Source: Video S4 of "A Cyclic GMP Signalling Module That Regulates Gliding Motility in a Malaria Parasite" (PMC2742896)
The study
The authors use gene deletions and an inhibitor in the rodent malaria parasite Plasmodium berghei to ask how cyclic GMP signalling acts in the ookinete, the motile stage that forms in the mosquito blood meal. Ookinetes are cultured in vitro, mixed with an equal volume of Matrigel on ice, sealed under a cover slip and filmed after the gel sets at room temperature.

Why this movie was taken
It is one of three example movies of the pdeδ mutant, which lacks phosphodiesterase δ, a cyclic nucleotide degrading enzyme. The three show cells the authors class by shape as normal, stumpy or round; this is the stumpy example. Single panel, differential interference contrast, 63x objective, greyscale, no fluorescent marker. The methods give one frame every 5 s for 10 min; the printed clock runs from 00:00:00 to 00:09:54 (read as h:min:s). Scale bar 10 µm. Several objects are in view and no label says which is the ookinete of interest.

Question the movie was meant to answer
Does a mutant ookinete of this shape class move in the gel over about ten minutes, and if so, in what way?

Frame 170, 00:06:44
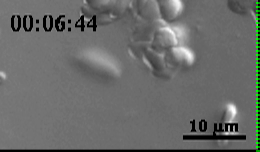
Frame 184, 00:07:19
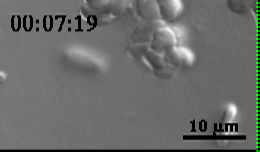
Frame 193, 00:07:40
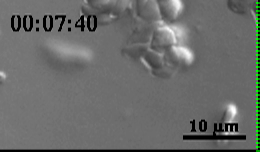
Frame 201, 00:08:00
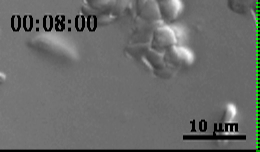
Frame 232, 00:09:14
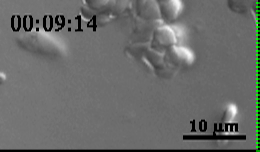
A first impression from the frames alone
Clump corner stretches toward the ookinete during its second burst and relaxes as it slows, as if an unseen link joined them. Seen: after the pause, as the ookinete glides off again (07:19 to 07:40), the clump's pointed corner extends by roughly 0.8 µm toward it, though no visible contact has existed for about a minute. By 07:55-08:00, as in-plane gliding slows, the corner draws back by about half a micrometre. The short body near the scale bar and the rest of the clump hold still, so drift does not explain it. Known: gliding apicomplexan zoites shed adhesive surface material in trails, and gliding traction should push surrounding gel backward, not pull it forward. Inference: a shed trail, membrane strand or strained gel fibre may tether cell and clump and transmit force over microns. A tether could even load the motor and help set when the cell slows. The timing match rests on one event.

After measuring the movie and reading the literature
Departing malaria parasite tugs cells left behind
In one event in one movie, blood cells a few micrometres behind a malaria ookinete gliding through gel were drawn after it and sprang back in the same five seconds in which the parasite jumped forward, probably because the gel between them was being pulled, though nothing in the movie shows the gel directly.

What cannot be tested comes first: the movie has no beads, gel label or z-stack, so what joins parasite and clump was never measured. Everything below about S4 rests on one event.

A stumpy pdeδ ookinete pushes past a clump of red cells, leaves it, hesitates, and glides off. The first reader saw the near corner stretch after it and relax as it slowed, and proposed an unseen tether.

The motion is real. Over 120 distinct time points the corner edge goes from 0.36 um inside its starting position at 434 s to 1.07 um outside at 459 s, springs back 0.36 um in one step and settles at 0.54 um. A contrast flip inflates the outward part; texture gives about 0.5 um. The recoil is the largest rightward step of 85 outside the contact period; the separate short body stays still.

Two details change its meaning. Four of five clump regions recoil together, graded from the near side to the far side. And recoil does not accompany slowing: it falls in the ookinete's largest step, 1.2-1.3 um in 5 s, with slowing 5-10 s later. Pull, release and forward jump fit better than a tether that brakes the motor.

Evidence against close coupling must be stated. Step correlation is not significant (corner r = 0.76, n = 12, p = 0.08; r = 0.38, n = 7 in the second burst), is absent in two other clump regions, and the clump once moved back while the ookinete advanced. A chance overlap with relaxation after contact keeps about 15%.

I infer that the gel carries the force (about 62%). In S3 one untouched cell shifted by 0.16 um within 30 s as an ookinete passed, against at most 0.28 px (0.04 um) at other times, though partly away from it. Wild-type S1 shows overshoot and slow return only where the ookinete overlaps the cells. Immobile S2 warns that frame jitter alone reaches 1 px. No other movie repeats the no-contact pull and recoil (0 of 4).

In Matrigel, Toxoplasma pulls beads inward from all sides and they return (PMC9839348); sporozoites show a force drop before a speed peak (PMC12884444). A discrete strand (about 20%) is not excluded, since a thin one would be invisible.

The source paper's passages and Figs 1, 2, 5 and S4 do not show the displacement. What is left as new is an ookinete example of a pull already shown in a relative. Beads around ookinetes leaving clumps, filmed in 3D at about 1 s, would decide: gel predicts convergence around the rear, a strand motion along one line.

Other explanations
(a) Discrete link (shed trail, red cell membrane strand, single gel fibre) that slipped or broke at 07:40-07:45: about 20%. For: earlier contact, largest motion at the corner facing the cell, abrupt release, lateral cluster quiet. Against: no strand in averages (DIC here would miss a thin one); S3 shows displacement of a cell never touched in the film. Recoil of several cells does not separate it from gel. (b) Delayed relaxation of the clump after being indented at about 330-370 s, or a red cell tilting by itself, coinciding by chance with the jump: about 15%. For: contrast flip, forward motion begins right after contact, weak step correlation, S1 cells overshoot and settle after contact. Against: overshoot of about 1 um then the largest reverse step of 85, in the step of the ookinete's largest advance. (c) Stage drift, focus jump or compression: about 3%. Against: short body and top of clump unmoved in that step. The idea that a tether loads and slows the motor is disfavoured: slowing follows release, 1 of 1 event.

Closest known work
Nearest: PMC9839348 (opened), Toxoplasma in 3D: Matrigel microspheres pulled towards the moving parasite from anterior, posterior and lateral positions and returning; in fibrin, periodic inward bursts that relax. Same: inward pull then relaxation in Matrigel. Left as new: an ookinete instead of Toxoplasma, red cells as chance markers, one event, recoil in the step of the largest advance. It saw no persistent stall force at the rear. PMC12884444 (opened), sporozoites on 2D gels: highest traction at the rear, peak-force drop followed by speed peak; other stage, 2D. PMC4286792 (opened), ookinete 3D tracks in Matrigel, and PMC8033522 (opened), ookinetes in gels of different stiffness: no report of ookinete gel pulling in the passages read.

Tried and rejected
Template registration of the corner before about 430 s: failed (contrast flip, ookinete overlap). Thresholded rear position: no velocity correlation at any lag for any patch (corner -0.17, bright edge 0.07 at lag 0); rear edge was unreliable (clock mask, shape change, x-limit), so replaced by registering the rear third and repeated without clump pixels. First short-body box included printed text; replaced. S1 'dot185' and S3 'leftcell' set aside: overlap with or blur from the ookinete. First S2 boxes were misplaced by the sheet header and one failed; redone with S5. Visible strand: none. Searches for ookinete trails or red cell tethers: nothing matching.

